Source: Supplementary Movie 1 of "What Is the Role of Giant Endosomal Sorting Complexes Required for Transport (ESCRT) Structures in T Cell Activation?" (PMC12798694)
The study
The authors culture human monocyte-derived dendritic cells (moDCs) with lymphocytes from other blood donors (about 80% T cells), a mixed reaction in which immunological synapses can form. They ask whether very large ESCRT protein structures, reported earlier in dendritic cells, occur at these synapses.

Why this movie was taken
It is the live counterpart of fixed, immunostained co-cultures. A moDC was electroporated with IST1-GFP (green; IST1 is an ESCRT-III protein) and cultured overnight in a glass-bottom dish without serum; allogenic lymphocytes, with no label mentioned, were then added at ten per moDC. Single panel, 37°C, epi-fluorescence; the grey image appears to be transmitted light, which the paper does not state. The printed clock runs from 00:00 to 266:30, apparently min:s; the legend gives 4 h 43 min. Scale bar 5 µm. The legend says 63x objective, the methods 60x.

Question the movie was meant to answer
Where is IST1-GFP in the moDC over time, and does its distribution change where lymphocytes touch the cell?

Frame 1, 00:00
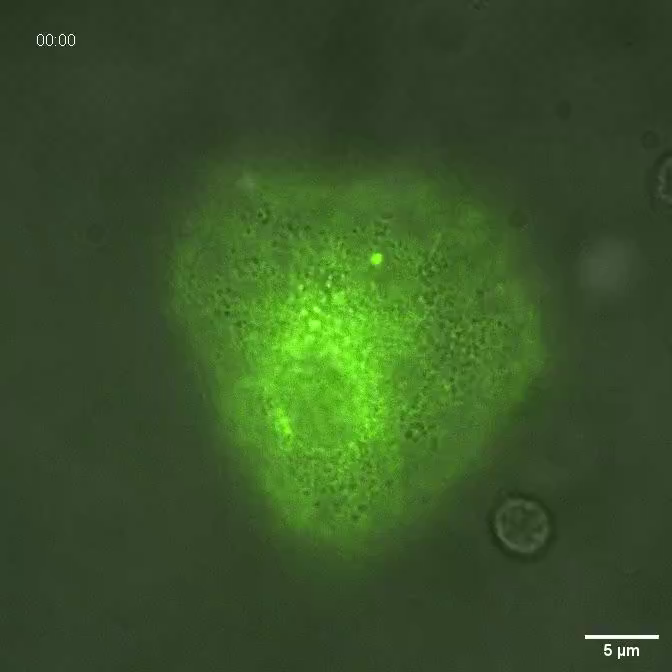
The system is an immune encounter: a monocyte-derived dendritic cell, which displays antigen on MHC molecules, and lymphocytes from another donor, some of whose T cells can recognise its foreign MHC and build an immunological synapse. IST1 belongs to ESCRT-III, whose subunits polymerise on membranes and, with the ATPase VPS4, drive scission and repair. From other work, IST1 also acts with spastin to cut recycling tubules from endosomes (PMC5412567). The experiment asks whether IST1-GFP stays with internal compartments or gathers where a lymphocyte touches.

At the start the dendritic cell is well spread and has no clear lymphocyte contact. One round, unlabelled cell, presumably a lymphocyte, lies just off its lower flank; by the scale bar it is only about 4 µm wide, small for a lymphocyte, so either the bar or the identification needs caution. IST1-GFP fills the cytoplasm, probably a large soluble pool, and is concentrated around a dimmer oval that is likely the nucleus, with small puncta crowded on one side, where endosomes commonly cluster. Cell thickness also brightens this region in epi-fluorescence. A single compact focus, nearly 1 µm across by the bar, sits apart from that cluster: it could be a large ESCRT assembly, a loaded endosome or an overexpression aggregate. Having formed before visible contact, it cannot be credited to a synapse here.

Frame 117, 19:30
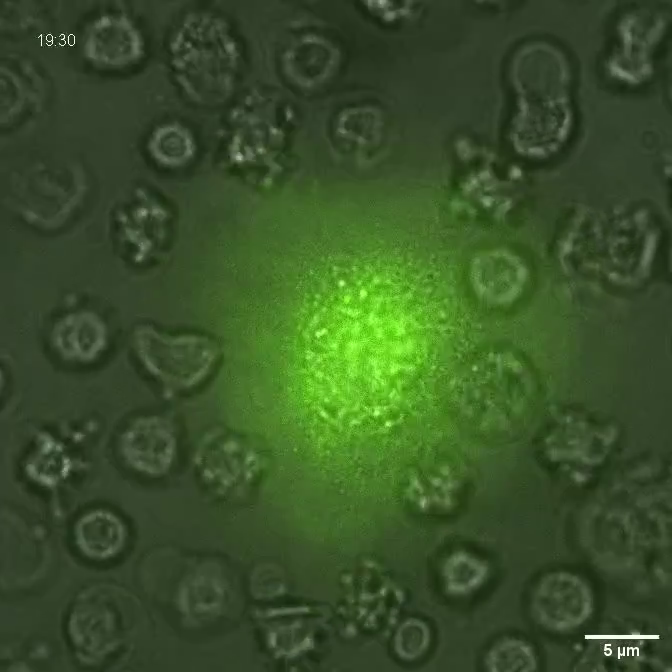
Lymphocytes are raining onto the dendritic cell while it begins to gather its interior. They probably arrive by settling, since blurred cells still above the focal plane precede the crowd. Once down, some stay round while others turn angular or ruffled, which could reflect adhesion and crawling, or blebbing in stressed cells. Several lie at or over the dendritic cell's thin margin, so synapses are possible, but overlap does not prove contact. No IST1-GFP gathers at these sites; the glow through overlying cells is most likely the dendritic cell's own.

Inside, IST1 puncta become more evident all around the perinuclear region, which shifts about 2 µm (by the doubtful bar) toward the right flank and becomes slightly more compact. A thin line at 03:00 may be an IST1-coated tubule. The compact focus draws nearer this region, fades, and is no longer distinct by 19:30: inward transport, disassembly or defocus. The blurring margin and lost nuclear outline suggest a focus change or cell thickening.

Because most newcomers look equally small, the scale bar, rather than the lymphocyte identification, is now the likelier error.

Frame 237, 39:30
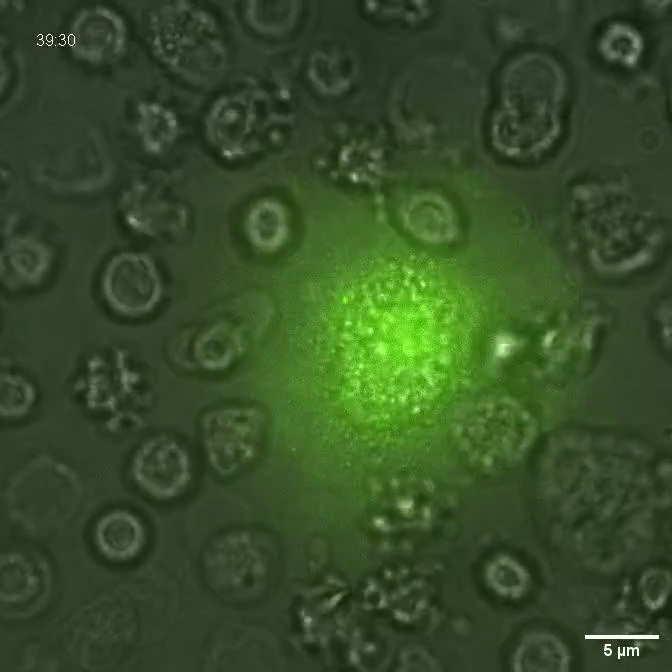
Lymphocytes now move about the dendritic cell's margin as well as arriving there, which looks more like scanning than a settled synapse. Several compact cells line the upper flank from 22:30 to 29:30, then change shape and place. A neighbour on the opposite side extends a flattened protrusion, as crawling T cells do. A granular cell at the right flank stays close throughout, so it is the better candidate for lasting contact, though adhesion is unproven.

IST1-GFP does not gather at any of these cells. Its puncta still crowd the cell centre, which drifts about 2 µm further (by the doubtful bar) toward the right flank and becomes somewhat more compact. Centrosome-led repositioning or whole-cell contraction could do this. The bright refractile body beside that flank at 39:30 is whitish, probably transmitted-light contrast rather than IST1. A tiny sharp spot at the cluster's edge, distinct from the first focus, holds its place while the cell's interior moves past it. Because it has crept by about half a micrometre since the start, a camera defect is unlikely; IST1-GFP held at the adherent membrane, or fluorescent debris on the glass, would explain it better.

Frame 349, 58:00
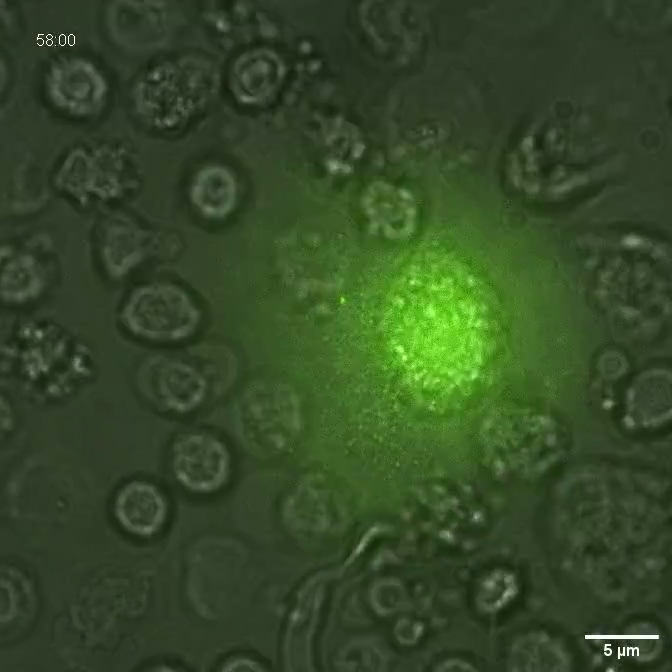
The dendritic cell is gathering its thick, organelle-rich body into a tighter oval and shifting it about 2.5 µm (by the doubtful bar) further toward the right flank, steadily and mostly after 45:30. Fine IST1-GFP puncta remain scattered in the thinner cytoplasm behind it, so the cell body is moving within a still-spread cell rather than the whole cell rounding up. Actomyosin contraction or early migration could drive this. The brighter centre probably reflects crowding and thickness more than new ESCRT assembly.

A neighbour dies abruptly: the doublet further out, a granular body with a clear bulge, rounds up, then collapses between 57:00 and 57:30 into a streaked crescent, as a bursting cell would. Some cells in this culture are therefore lysing.

Lymphocyte contacts remain mixed. One at the upper flank stays close while turning from smooth to ruffled, and the granular one at the lower right persists; neither has an IST1 accumulation facing it. An unlabelled cell below stretches a long process toward the dendritic cell, tipped by a straight, bright rod like the one already beside that cell at 07:00, so a stiff body may be holding the process out.

The tiny spot stays put as the cell body leaves it behind, as expected if it is anchored to the substrate.

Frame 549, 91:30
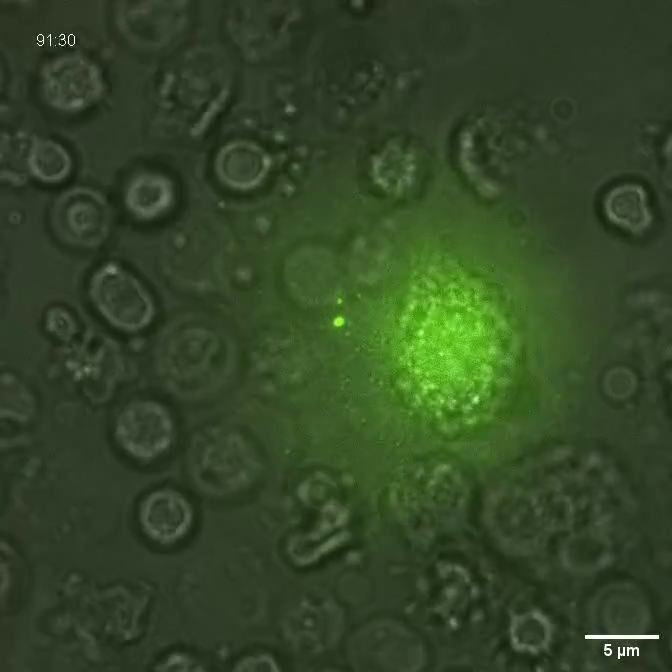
The dendritic cell now builds a new compact IST1-GFP focus in the thin cytoplasm behind its body. The focus first rises above background at about 78:00, then brightens in place more than fourfold between 79:00 and 91:30, reaching about 0.7 µm by the doubtful bar. Growth without travel suggests local assembly or accumulation, on an endosome or damaged membrane for instance, or aggregation of overexpressed protein. Because the tiny spot beside it keeps a constant brightness, refocusing alone is a poor explanation.

Unlike the first focus, this one appears after lymphocytes arrived. A pale granular cell lies about 2 µm away when it starts, brings its margin up to the focus around 83:00 and has withdrawn by 86:00, while the focus goes on brightening. A smooth, pale, defocused cell then settles close to the tiny spot. Onset before apparent contact, and growth after withdrawal, argue against a simple synaptic trigger, but these blurred cells may touch in other planes.

The body shifts only about 1 µm further toward the lower right and nearly stops, leaving fewer fine puncta behind it; these may have been drawn inward or lost from focus. The granular lymphocyte slides beneath the body but stays close, without facing IST1 enrichment. The long process below is withdrawn by 69:00, but its straight rod remains beside the cell, so rod and process are separate things.

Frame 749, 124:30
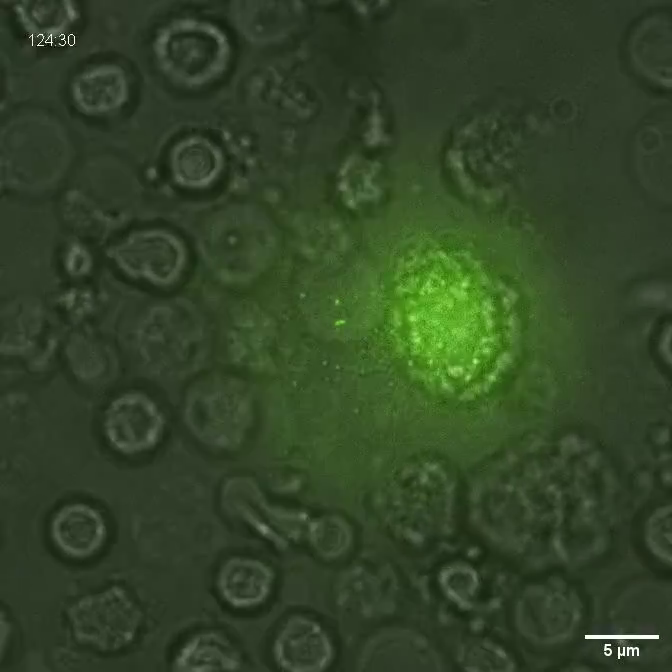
The compact IST1-GFP focus behind the dendritic cell's body changes form quickly: it brightens until about 96:30, then loses about two-thirds of its signal by 101:30 and becomes a thinner rod, about 0.7 µm long by the doubtful bar, that afterward dims only slowly. A round assembly or swollen endosome may have partly disassembled or drawn out into a tubule, since IST1 can coat tubules, but a tilted aggregate would look similar. The tiny neighbour dims by about half in the same minutes, so a local change of height or focus may contribute; it explains less well why the rod is narrower and sharp. A smooth, pale, defocused cell overlaps the site until about 97:00 and has moved off upward as the rod appears, and another pale cell overlaps it around 102:30 to 113:30; contact is unproven in both cases.

Over the same few minutes the body pulls in its lower end by 1.5 to 2 µm and shifts upward by about 1 µm, then nearly stops, rounder and with a granular rim. A contraction could link the two changes. Rod and tiny spot do not follow, so both are probably anchored in thin cytoplasm or left on the glass.

Lymphocytes remain mobile: the ruffled one shifts along the upper flank and an elongated one below touches a round cell. The granular one stays close, still without facing IST1 enrichment.

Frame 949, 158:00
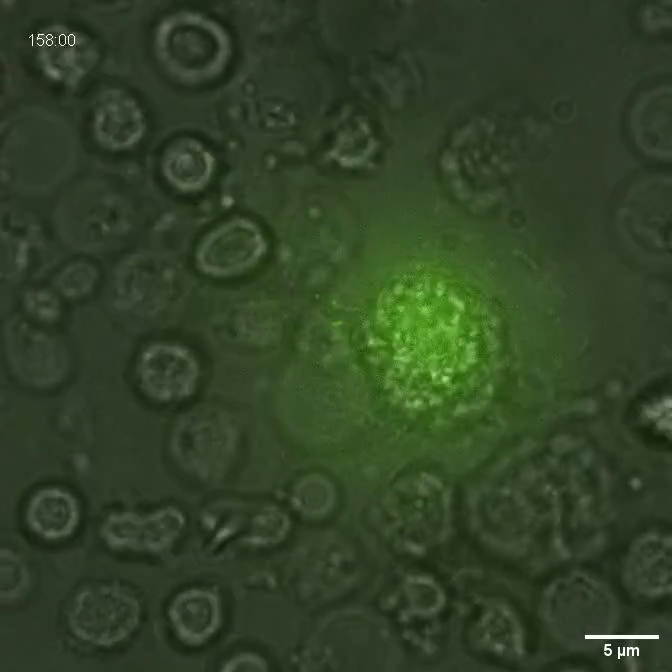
The dendritic cell's body has reversed course, drifting gradually about 1.5 µm (doubtful bar) back toward the IST1 rod and downward while becoming rounder. This weakens my migration reading: repositioning within an anchored, still-spread cell fits better. Its glow is grainier and about one-eighth dimmer, which could reflect flattening, defocus or bleaching.

The IST1 rod holds its position and orientation but fades steadily from about 129:30, losing more than half its contrast by 158:00. The tiny neighbour fades earlier still. Because both weaken much faster than the body, bleaching shared by the whole cell cannot account for it; defocus of this thin region or gradual loss of bound IST1 fits better, though a fixed structure that cannot exchange its protein would also bleach faster than a refreshed soluble pool. A small, pale, ring-like cell or vesicle drifts over the site from about 141:30. IST1 does not increase beneath it, and because the focus formed an hour earlier, this visitor cannot have triggered it.

The ruffled lymphocyte wanders back and forth and ends farther from the body, favouring scanning over a stable synapse. The granular one stays close, still without IST1 enrichment facing it.

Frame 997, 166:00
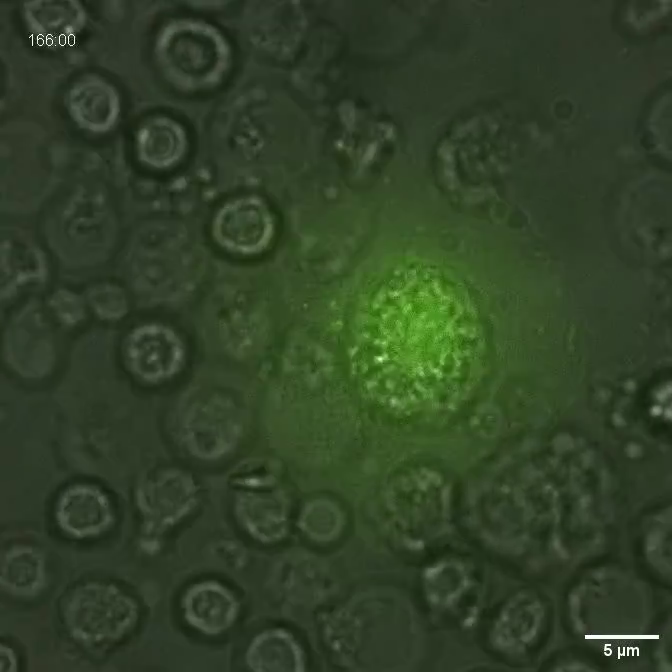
The dendritic cell keeps drawing its organelle-rich body back toward the IST1 rod, another 0.8 µm or so by the doubtful bar, and stays rounded. Continued drift in the reversed direction fits contractile repositioning within a spread, anchored cell. Its granular rim is now clearer on the leading flank, consistent with endosomes and other organelles packed around the body, though focus contributes.

The IST1 rod weakens further until about 162:00, then holds a low but steady signal at the same site through 166:00, although the approaching body glow makes it look like a few dots. The rod has therefore not been dismantled in these minutes. A core of IST1 that no longer exchanges, anchored below the body's path, would behave this way; the earlier part of the fading may be loss of looser protein, bleaching or defocus.

Lymphocytes remain active without settling. One at the upper left margin alternates between oval, angular and round while moving little, the ruffled one keeps remodelling its protrusions, and an elongated one below pivots and shortens beside its round neighbour. The granular cell persists below. None is faced by an IST1 accumulation, so shape activity near the cell still does not visibly recruit IST1.

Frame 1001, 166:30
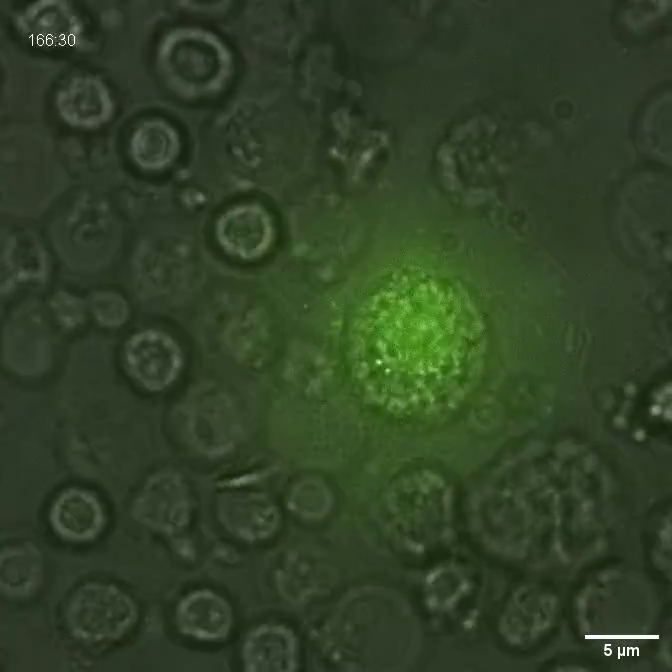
Over this half-minute the dendritic cell holds its organelle-rich body and IST1-GFP essentially where they were. At the recent drift rate it would have moved only about 0.05 µm, so this does not show that contraction has stopped. The weak IST1 signal at the rod's site is still present beside the body, elongated as before, so the small dots there are most likely the rod seen through the body's glow.

The lymphocytes are far more mobile. Many round ones away from the body shift up to about 0.5 µm (doubtful bar), several downward or to the left, while the dendritic cell stays fixed. This rules out simple stage drift and suggests loose attachment, moved by medium currents as well as crawling. Below, the round neighbour of the elongated lymphocyte slides about 1.5 µm along it, so that pair is not rigidly bound. The granular cell barely moves, consistent with firmer adhesion, yet no IST1 enrichment faces it.

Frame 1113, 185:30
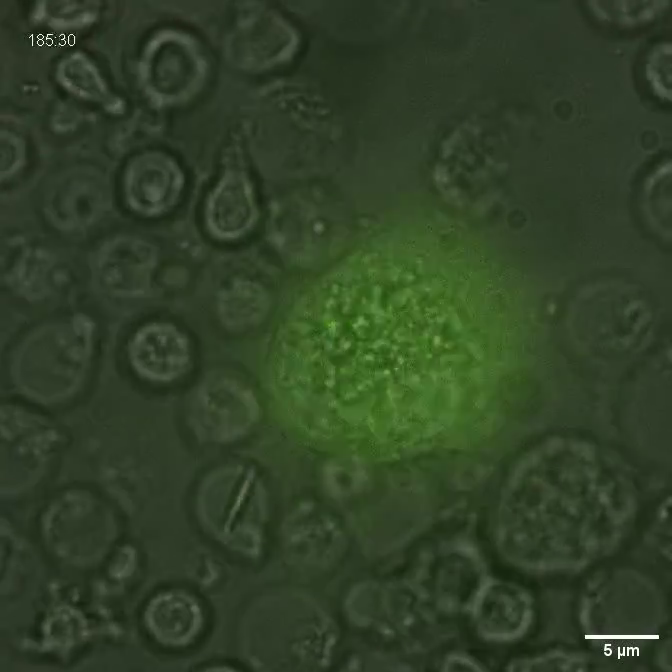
The dendritic cell passes from a compact, rounded state to a ballooned one. Its first change cannot be timed: between 166:30 and 167:00 the whole scene jumps at once, with lymphocytes displaced and reshaped, fixed debris shifted by about 0.7 µm and the body 2.5 to 3 µm nearer the old rod site. Time was probably skipped here, perhaps much of the 16 minutes by which the clock falls short of the stated duration. The body then drifts about 1 µm more and stays round, with crisp granules, until 182:00.

From 183:00 the body loosens, and at 185:00 to 185:30 it opens into a cell with granules dispersed through the middle and a smooth IST1-GFP-filled margin. Total IST1-GFP hardly changes, so the protein spreads from body to margin rather than leaking, which argues against gross rupture so far. The faint outer glow does not widen: the thin, spread cytoplasm seems to merge with the body. Swelling or blistering of a stressed cell is likely; respreading is possible. The anchored IST1 rod still shows as an elongated spot at the body's left flank.

A lymphocyte at the upper left has a thin process by 167:00 and elongates from 179:00 into a pear shape with a uropod-like tail pointing away from the body. The granular cell below is replaced across the jump by a crescent in nearly the same place, so it may have collapsed rather than left. The "elongated lymphocyte" is probably a rigid needle or plate beside or within a cell.

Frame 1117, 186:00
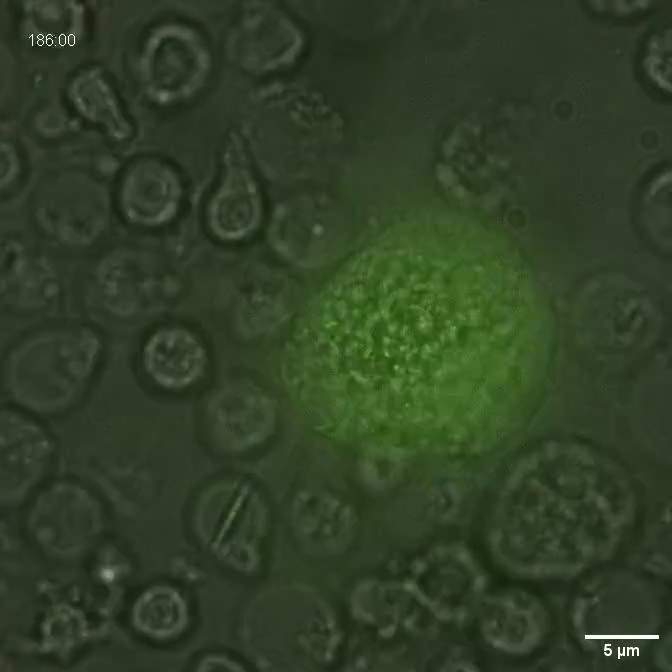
The dendritic cell's swollen interior is now moving and its outline rounding, as if only loosely held to the glass. Within half a minute its granule field and left flank shift about 1 to 1.5 µm (doubtful bar) to the right, far faster than the slow drift of earlier minutes. The opposite margin, blurred before, becomes a smooth, convex, IST1-GFP-filled border. A respreading cell should grip the substrate, so this weakens that reading and favours a swollen or partly detached cell, though a focus change may help sharpen the edge. The retained GFP still argues against gross rupture.

Several lymphocytes along the trailing flank shift about 1 µm or more the same way, while some farther cells stay or drift oppositely. They may be tethered to the dendritic cell, or share a local current. The pear-shaped lymphocyte barely advances. IST1 stays diffuse around reshuffled granules, with no contact-site enrichment. The elongated IST1 spot at the old rod site holds position to within about 0.1 µm as the granules pass, so it is not carried with the cell's contents and is probably fixed to the adherent membrane or the glass.

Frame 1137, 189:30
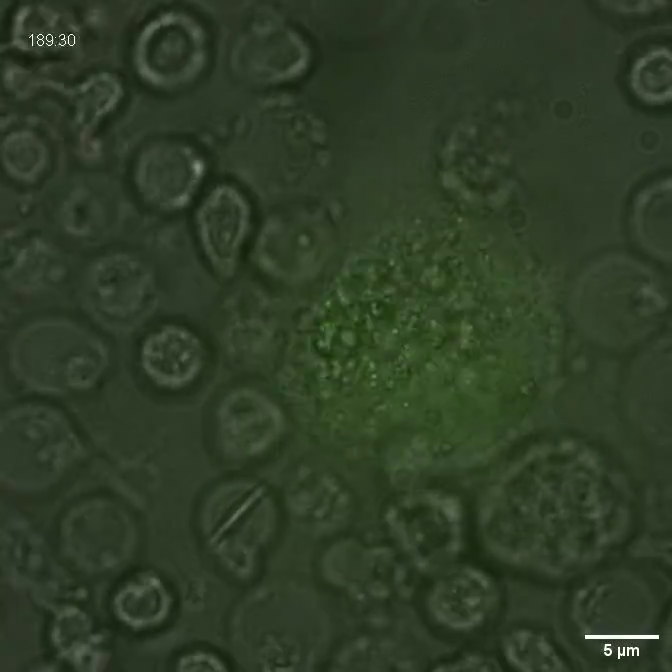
The dendritic cell is probably losing its plasma-membrane barrier and dying by lysis. Diffuse IST1-GFP changes little until 187:00, then falls steeply from 187:30 to 189:30, far too fast for bleaching after three hours of slow dimming. Lymphocytes and granules stay sharp, so defocus is an unlikely main cause. The cell keeps its width while its margin fades, as expected if soluble IST1-GFP leaks out through large pores or tears; quenching by acidification is an alternative. Retained GFP argued against rupture until now, and this loss makes the earlier enlargement look like swelling before lysis.

Granules and small puncta stand out as the haze clears. Some may be membrane-bound IST1, but their emergence need not mean new ESCRT-III repair assemblies. Cytotoxic lymphocytes, light or electroporation stress could be responsible; no IST1-marked contact identifies the cause.

The pear-shaped lymphocyte reverses polarity, its tapered end now pointing the opposite way, so at least this neighbour remains active.

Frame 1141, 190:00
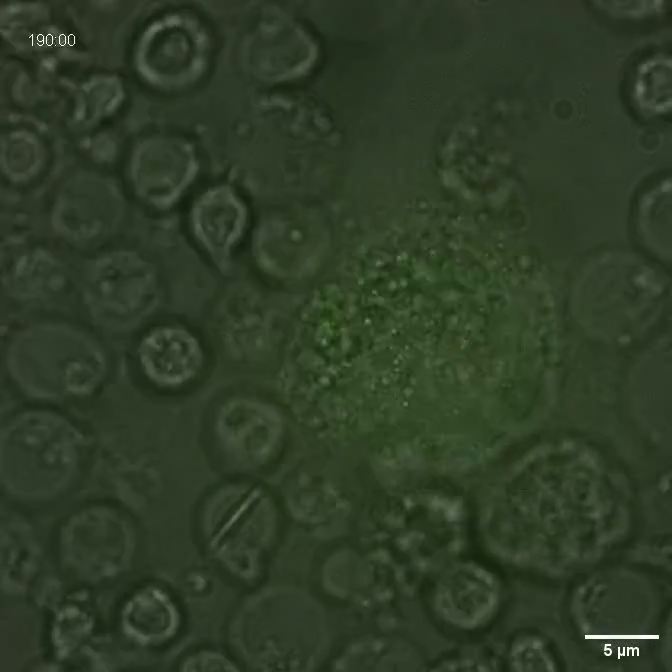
The dendritic cell is still losing soluble IST1-GFP: its diffuse signal drops by roughly another quarter in this half-minute, as expected while protein escapes through a failed plasma membrane. Its contents hardly move. Granules on the left flank creep outward by only about 0.2 µm (doubtful bar), and the opposite margin stays put and is still traceable. The cell is therefore emptying without visibly widening, and slow loosening of the granules fits passive dispersal in a failing cytoskeleton better than active crawling. Weak IST1-GFP haze remains inside, so leakage is incomplete, or the remaining protein is bound or trapped. As the haze clears, a compact IST1-GFP spot stands out on the left flank, at the site of the earlier rod, which suggests that this IST1 is held and not soluble.

The pear-shaped lymphocyte keeps its new polarity but broadens and becomes angular, so it is still remodelling. The crescent-shaped cell below the dendritic cell turns more granular and irregular, perhaps blebbing. No IST1 gathers facing either.

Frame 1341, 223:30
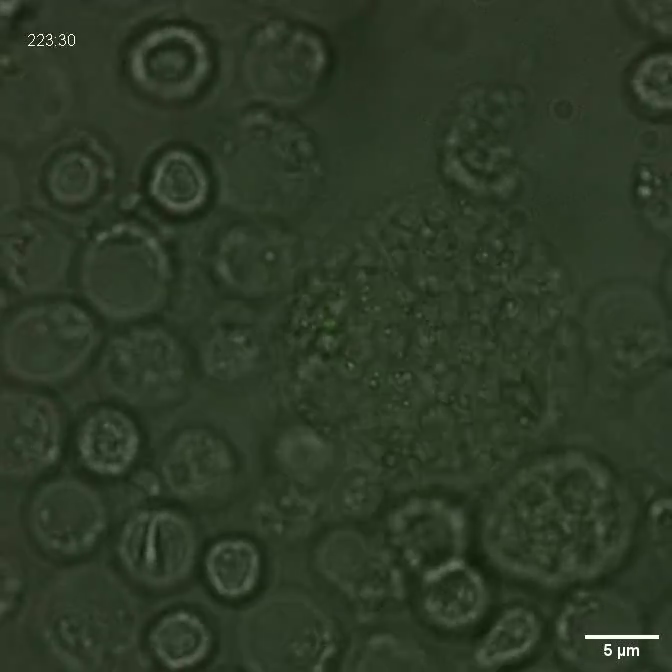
The dendritic cell has finished losing its soluble IST1-GFP and persists as a leaky remnant on the glass. By 195:30 the haze is almost gone, and little more is lost afterward, which strengthens the lysis reading. The remnant keeps its footprint while fine, crowded granules become sparser and coarser and spread into the formerly smooth side, probably by organelle swelling, clumping or dispersal without cytoskeletal order.

The IST1-GFP that remains is a short, rod-like spot at the left flank. It lies where the earlier rod lay, within about half a micrometre once the scene's jump is counted, with the same length and orientation, so it is most likely the same structure. IST1 that survives while the soluble pool washes out must be trapped, insoluble or membrane-bound: a stable ESCRT-III assembly is possible, but aggregated overexpressed protein is equally so. No lymphocyte clearly touches it.

The pear-shaped lymphocyte moves about 2 µm (doubtful bar) away by 195:30, trailing a thin uropod-like tail that then shortens to a knob as the cell slows and rounds. Beside it, an angular cell swells into a clear sphere with a thin crescent of cytoplasm, suggesting damage is not confined to the dendritic cell. The rotating needle stays within a round cell's outline, favouring an internal position.

